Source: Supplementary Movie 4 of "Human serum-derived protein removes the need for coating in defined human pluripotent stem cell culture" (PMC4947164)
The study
The authors add inter-α-inhibitor (IαI), a protein from human serum, to the defined medium E8 when seeding human embryonic and induced pluripotent stem cells on uncoated plastic. They test attachment, survival, long-term growth and differentiation, mostly against E8 on vitronectin-coated plates.

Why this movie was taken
It belongs to the tests of differentiation capacity after long-term culture. Human iPSC line K2C was grown for 40 passages in E8 with IαI, then allowed to differentiate spontaneously as embryoid bodies: 2 weeks floating in medium with 20% FBS, then 2 more weeks plated on a surface coated with Matrigel or Synthemax (which one is not stated for this movie). Live-time recording with a Nikon E990 camera on a bright-field microscope; no fluorescent marker is described. Single view, opening with a text card; no comparison panel. No clock or scale bar is visible in the frames supplied, and the frame interval is not stated. Many frames are repeats.

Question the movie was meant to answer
What do the plated cells look like after this differentiation, and what, if anything, do they do during the recording?

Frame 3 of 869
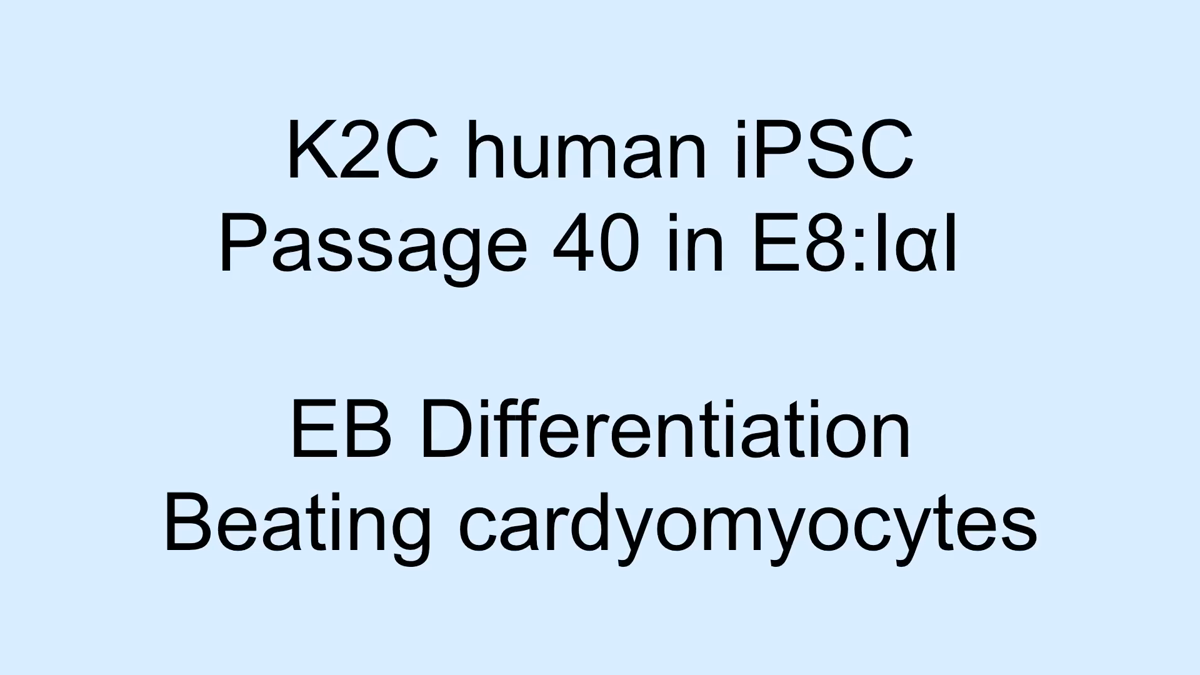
The system is a human iPSC line, K2C, tested for whether it can still build specialised tissue after 40 passages in E8 with IαI. Pluripotent cells grown as floating embryoid bodies lose the signals that hold them undifferentiated. In other work, their cells then exchange Wnt, BMP and Nodal signals and sort into derivatives of all three germ layers; serum adds poorly defined inducers. Some mesoderm can become cardiomyocytes, which assemble sarcomeres and couple through gap junctions. In such immature heart cells, spontaneous depolarisation, driven by membrane pacemaker currents and calcium release from internal stores, opens L-type calcium channels. The calcium rise lets myosin pull on actin, and reuptake of calcium relaxes the cell. A coupled patch therefore shortens rhythmically without nerves, tugging on non-muscle neighbours and the matrix beneath.

No cells are visible yet: this frame is a title card, which gives the line and passage and announces "beating" cardiomyocytes. That is the authors' identification, still to be tested against the images. Rhythmic, local shortening with recoil would support it, whereas drift of the whole field would not. Without a marker, motion can show contractile function but not cardiac proteins, and one line without a comparison cannot show how efficiently cardiomyocytes form.

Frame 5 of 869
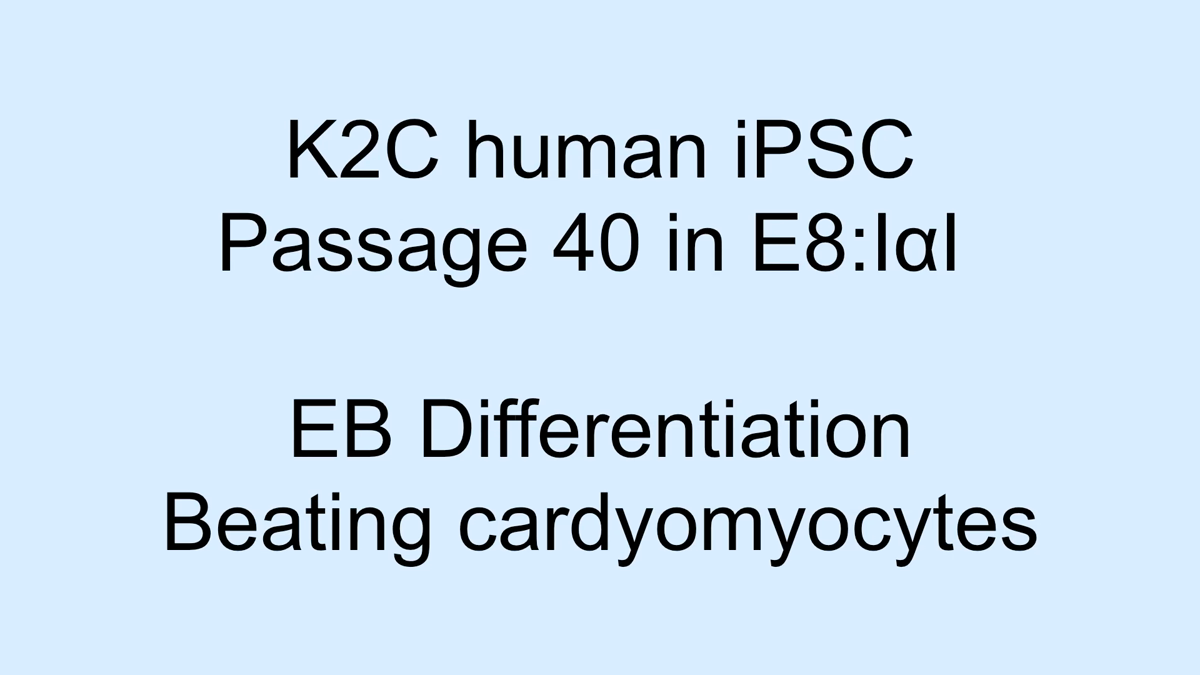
The K2C-derived cells are still out of view: the title card is unchanged, so this interval says nothing about whether they contract, rest or have formed heart muscle at all. The stillness belongs to the card and should not be read as a quiet phase between beats. The cardiomyocyte identity therefore remains the authors' label, to be tested once the plated embryoid body outgrowth appears.

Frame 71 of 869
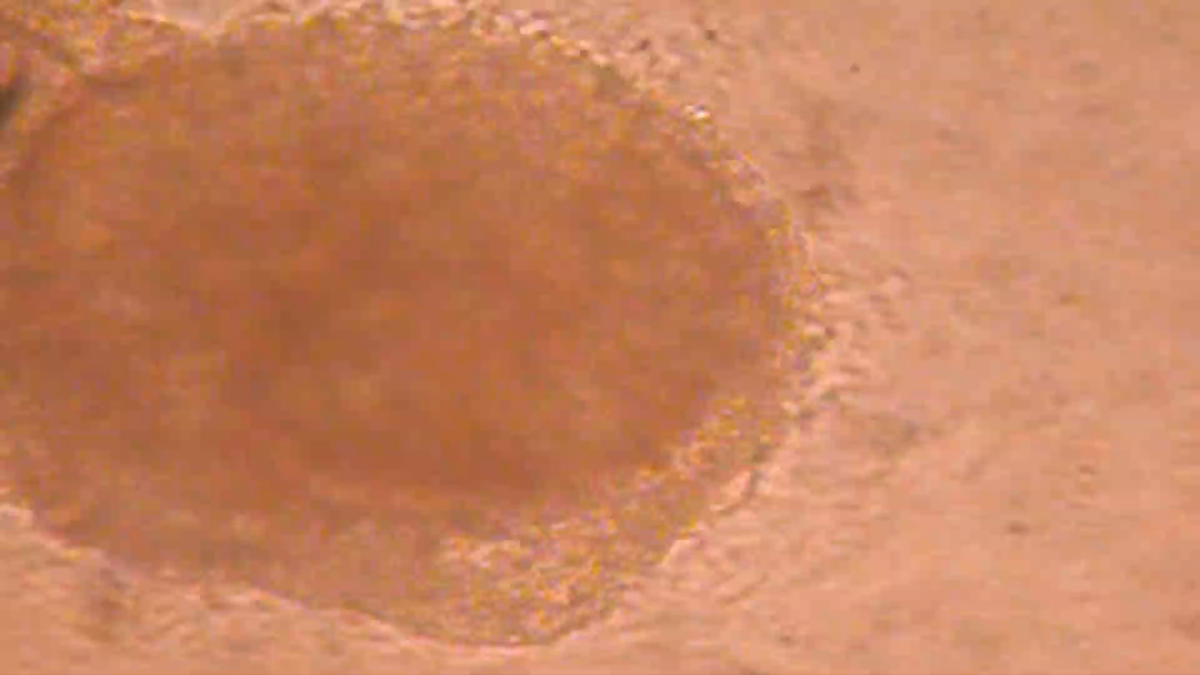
The K2C cells have stayed together as a thick, rounded tissue mass, most likely the body of a plated embryoid body that has attached without flattening completely. Its centre is dark because light must cross many cell layers; dead cells or matrix could add to this, and bright field cannot separate them. The margin thins into a paler, granular rim. Small refractile bodies and faint, elongated texture just outside it probably mark cells that have spread onto the coating. In other embryoid body cultures, integrin-based adhesion lets outer cells crawl away while cadherin contacts hold the core together, and that mixed tissue often includes fibroblast-like cells alongside any muscle.

Since this is the first view of the tissue, it shows architecture but no movement. It neither supports nor weakens the cardiomyocyte label. If a coupled muscle patch lies within, its pull should show as repeated displacement and recoil of the mass or rim relative to the surrounding layer.

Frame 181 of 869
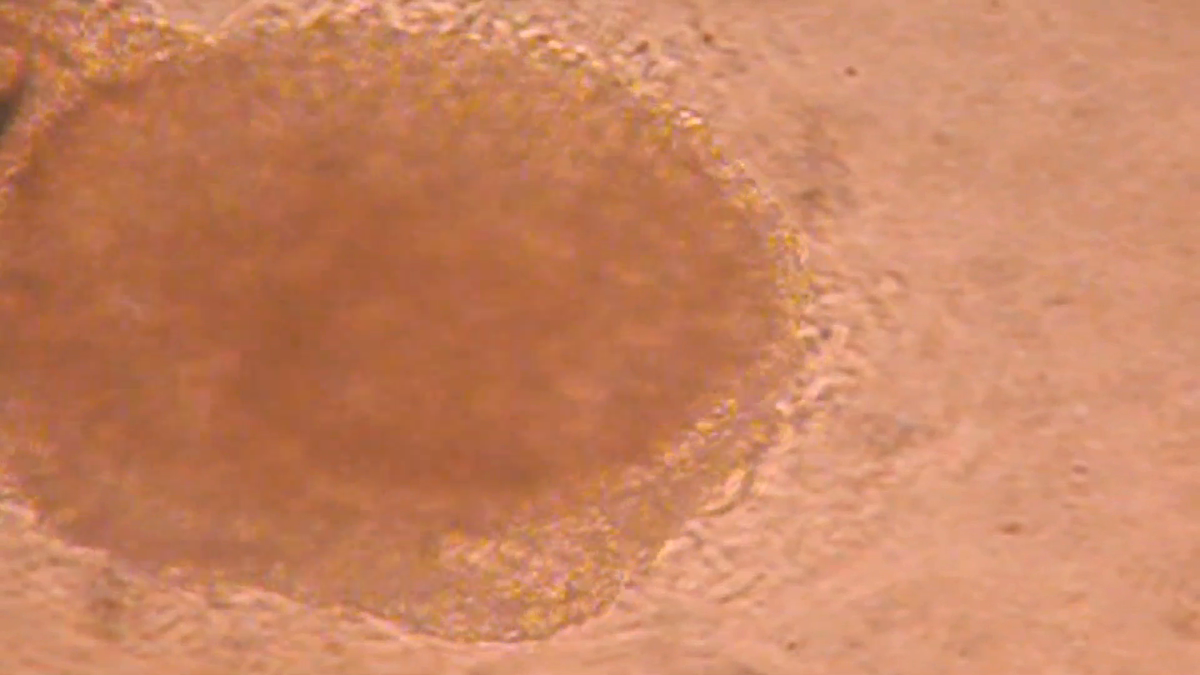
The tissue mass contracts three times, the first evidence that it contains muscle-like cells. Shortening starts at about frames 85, 129 and 171 and peaks at about frames 89, 131 and 175. The core darkens and the end far from the granular rim is drawn toward it, while the opposite side moves slightly inward, so the mass shortens rather than slides. It then returns close to its earlier outline, and frame 181 catches the late recovery of the third beat. The surrounding layer stays nearly still during all three; only the small shift over the first few frames of this view moves the whole field, so it is not a beat.

Shortening takes a few frames and release about twice as long or more. In cardiomyocytes, fast calcium entry and store release followed by slower removal would give that shape. The similar pattern each time suggests that the same coupled patch fires again, with elastic neighbours and matrix stretching it back. The darkening probably reflects thickening, although focus may contribute. The onsets lie 44 and about 42 frames apart, which points to a regular pacemaker, although two intervals are few and no clock converts them to a rate. This supports the cardiomyocyte label without excluding other spontaneously active muscle.

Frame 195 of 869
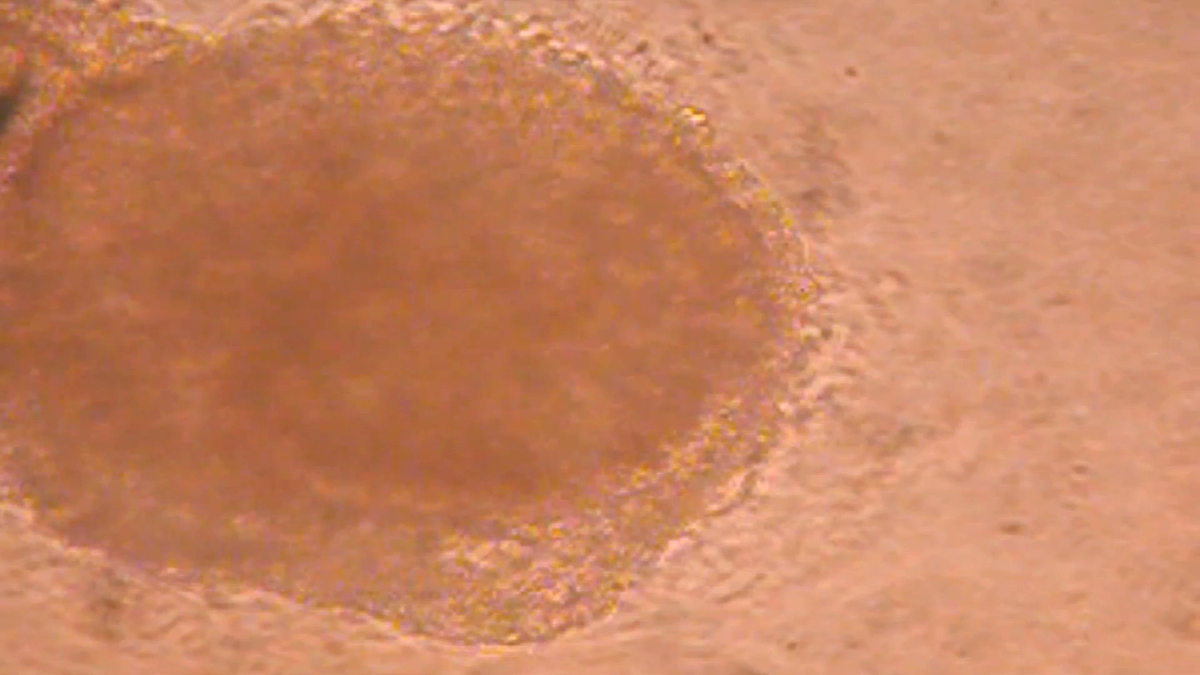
The tissue mass finishes relaxing from its third contraction. The core eases back from the granular rim, which opens out again, with most of the remaining movement over by about frame 185; the mass is then almost still to frame 195. The cells spread on the coating outside barely move, which again places the movement within the mass.

In cardiomyocytes, such release follows when calcium is pumped back into stores or extruded and myosin lets go of actin; stretched neighbours and matrix then restore the shape. That is probably what happens here, although calcium is not measured. The mass ends at nearly the outline it had between the earlier beats, so the deformation is elastic and leaves no visible rearrangement. A third full recovery strengthens the case for regular, repeated contraction, but motion alone still cannot identify the cells as heart muscle.

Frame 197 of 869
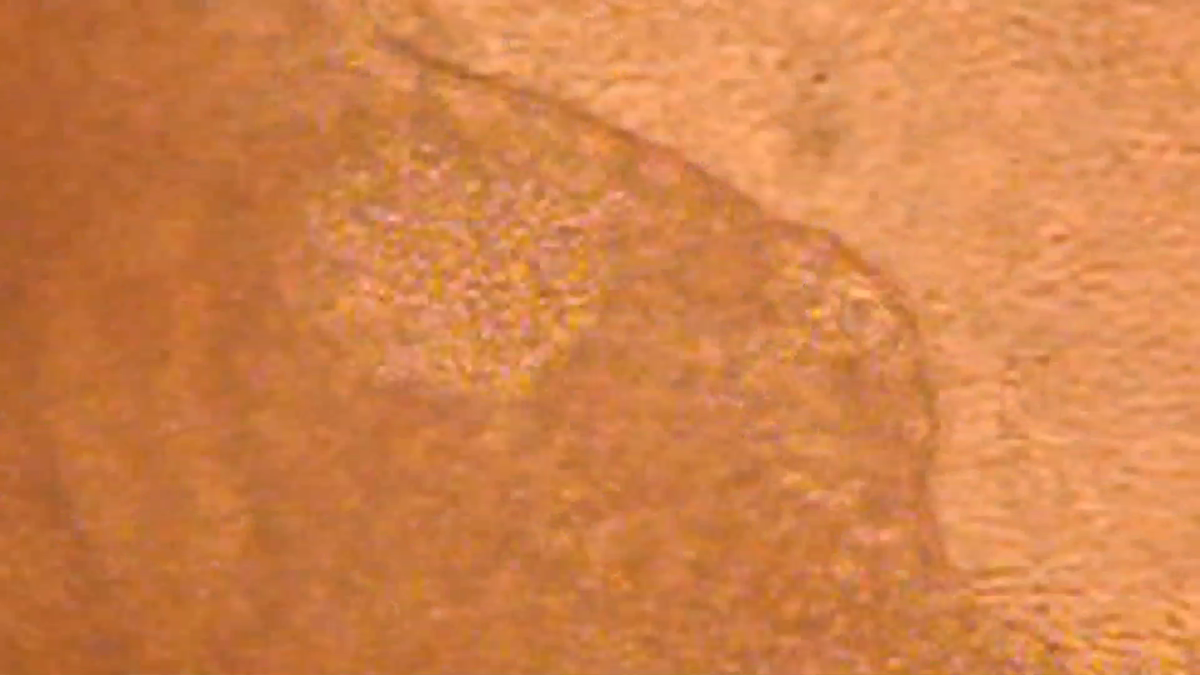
The recording cuts to a second tissue area between frames 195 and 196, so the abrupt change is not a contraction. This may be another outgrowth or a different part of the same one. No beat can be read from this first view, and it becomes the new resting or contracted reference.

Here the K2C-derived cells form a broad, thick lobe whose outer edge is smooth and sharply bounded, unlike the ragged, granular rim of the first mass. Such an edge suggests that surface cells hold together as a continuous layer under tension, perhaps an epithelium like those covering embryoid bodies in other work, though bright field cannot identify it. The granular patches inside may be thinner regions or clusters of rounded or dying cells. Outside, the finely streaked layer probably consists of elongated cells spread on the coating. If muscle lies within this lobe, its edge or patches should shift and recoil against that layer.

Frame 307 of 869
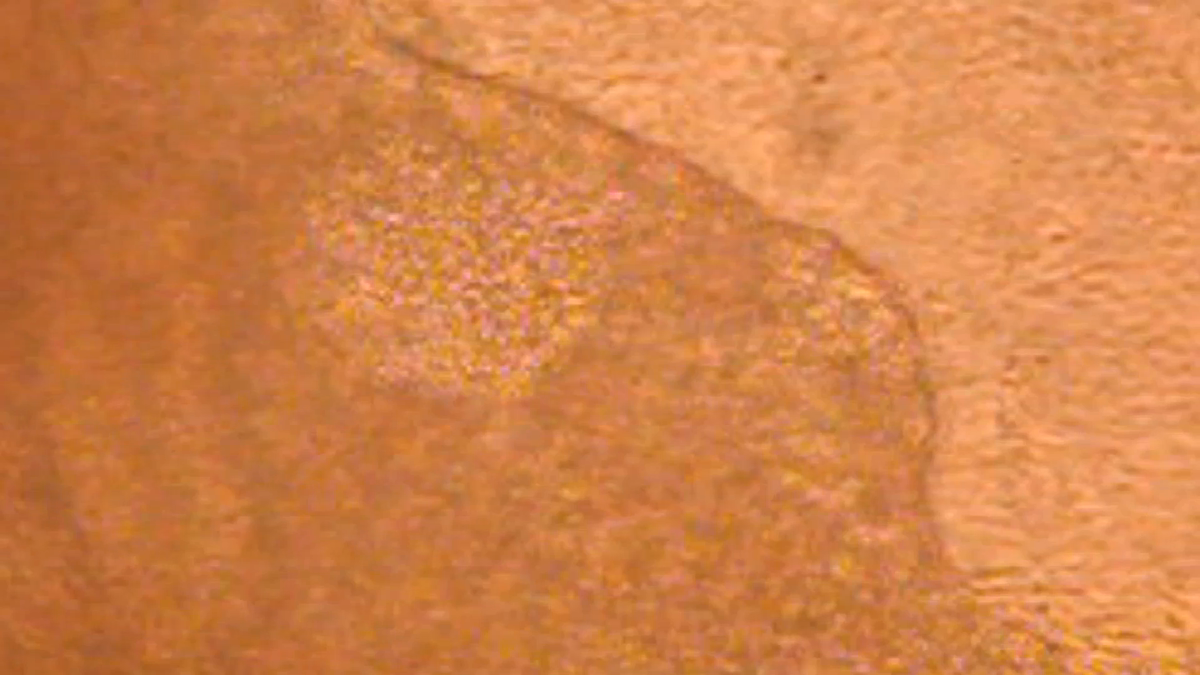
The second tissue area also contracts, and its two brief deformations show that the outline at frame 197 is the resting shape. Shortening begins at about frame 215 and again at about frame 288, peaks within a few frames, and is almost fully released about 15 frames after each onset. Each time the lobe's lower flank is drawn inward, its smooth edge puckers around a small bulge, and the small granular patch inside it loses contrast. The upper part of the large granular patch moves a smaller but clear distance toward that flank. The spread cells outside hold their positions, so the force arises within the lobe.

Because the flank and the large patch move toward each other, the shortening tissue probably lies between or beneath them, while the surface layer folds passively and springs back. The return of nearly the same pucker suggests that the same coupled muscle patch is firing again. A quick pull and slower release, as in the first area, strengthen the cardiomyocyte interpretation. Between the beats the lobe is still, so the two onsets are successive beats about 73 frames apart.

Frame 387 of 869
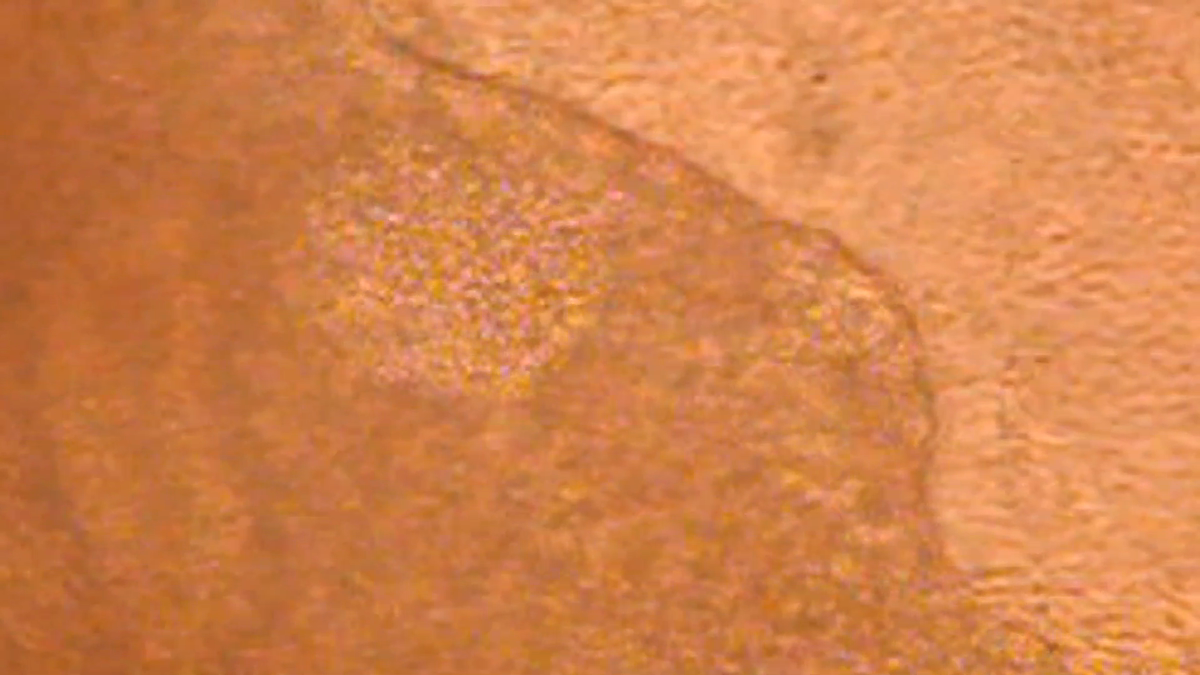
The lobe rests, contracts once more and rests again. From frame 307 to about 359 the flank keeps its smooth edge. At about frame 362 it is drawn inward and puckers around the same bulge as before, stays shortened until about frame 367, and is nearly back by frame 377. The large granular patch again moves toward the flank, while the cells outside stay put. The slight blur of the small granular patch at frame 374 is the tail of this beat.

The third beat begins about 74 frames after the second, almost the interval between the first two, so this patch fires steadily. The same displacement pattern each time fits one coupled patch excited from a stable pacemaker site. The outline afterwards matches frame 307, so the beats deform the tissue elastically, with no visible lasting rearrangement or loss of attachment. If this is heart muscle, calcium is probably low during the long rests, so troponin and tropomyosin keep myosin from pulling on actin while pacemaker currents or calcium leak from stores bring the cells toward their next firing. Bright field shows none of that chemistry.

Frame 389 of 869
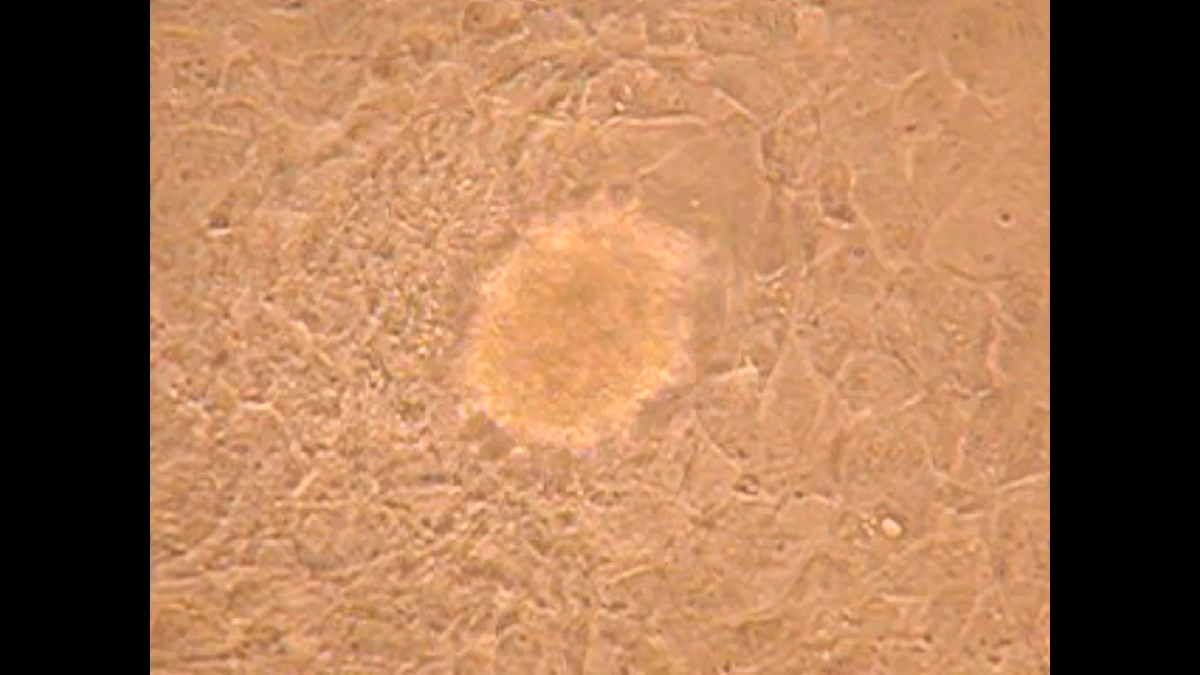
The K2C-derived cells have built a different arrangement in this third area, to which the recording cuts between frames 387 and 388, so the change is not a contraction. A compact, rounded cluster sits within a continuous layer of attached cells. Its halo-like brightness suggests that it stands several cells thick and bends light at its curved edge. On one side the layer is crowded and rough; on the other, broad, flat cells meet along visible borders. That difference probably reflects mixed cell types, or different crowding, in the outgrowth; no marker tells which.

In other embryoid body cultures, cardiomyocytes often beat as small coupled clusters among non-muscle cells, but a round cluster could equally be neural, epithelial or incompletely differentiated. Nothing here yet shows contraction. If the cluster is muscle, it should shorten and recoil, tugging on the thin cells attached to it while more distant cells stay still.

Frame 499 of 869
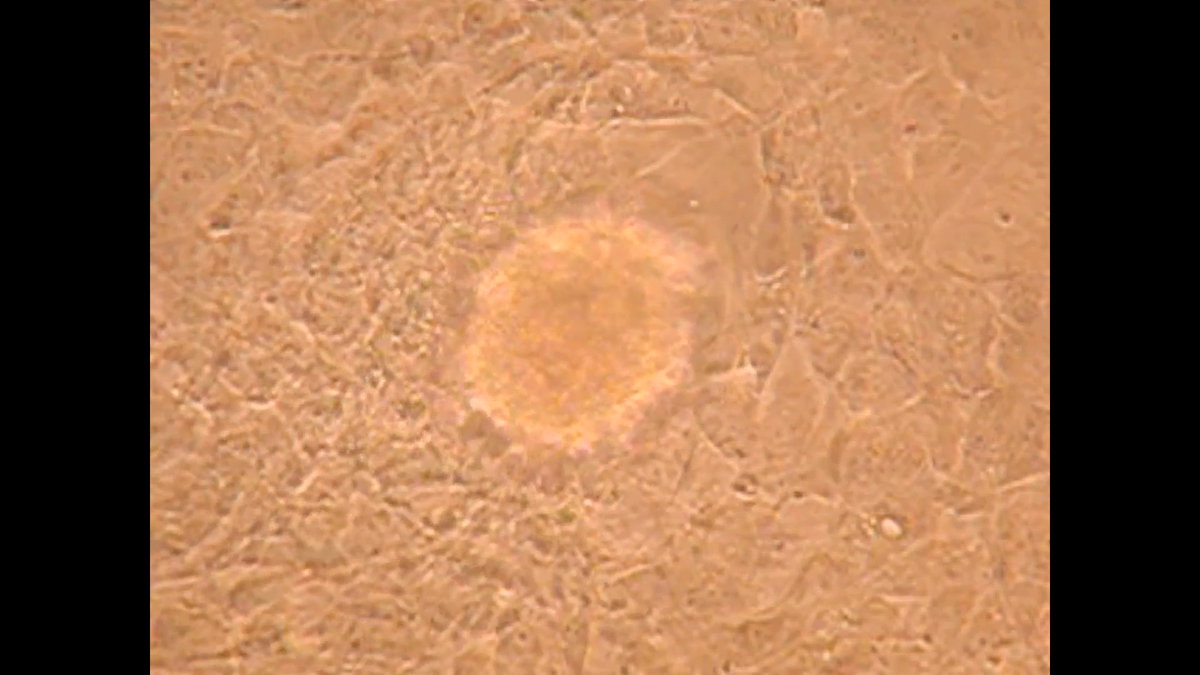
The third area contracts twice, and the crowded layer beside the cluster is probably the main muscle. Shortening starts at about frames 397 and 489 and peaks at about frames 401 and 493; frames 407 and 499 already show recovery. At each peak the crowded cells below and beside the cluster are drawn together, and the cluster is pulled toward them by a few per cent of its own width. The crowded layer is compressed several times more strongly than the cluster. The broad, flat cells farther away keep their borders, so the pull is local and fades with distance.

The cluster may add some shortening of its own, and its slight change of outline fits being tugged or tilted, but most of its movement looks passive. A sheet of muscle shortening beside it, probably coupled through gap junctions, would drag the attached cluster along, and stretched neighbours would then restore both. The area is nearly still between the two beats, whose onsets lie 92 frames apart. Spontaneous contraction in a third area strengthens the cardiomyocyte interpretation without proving heart muscle. Because the cluster appears largely carried, its own cell type remains open.

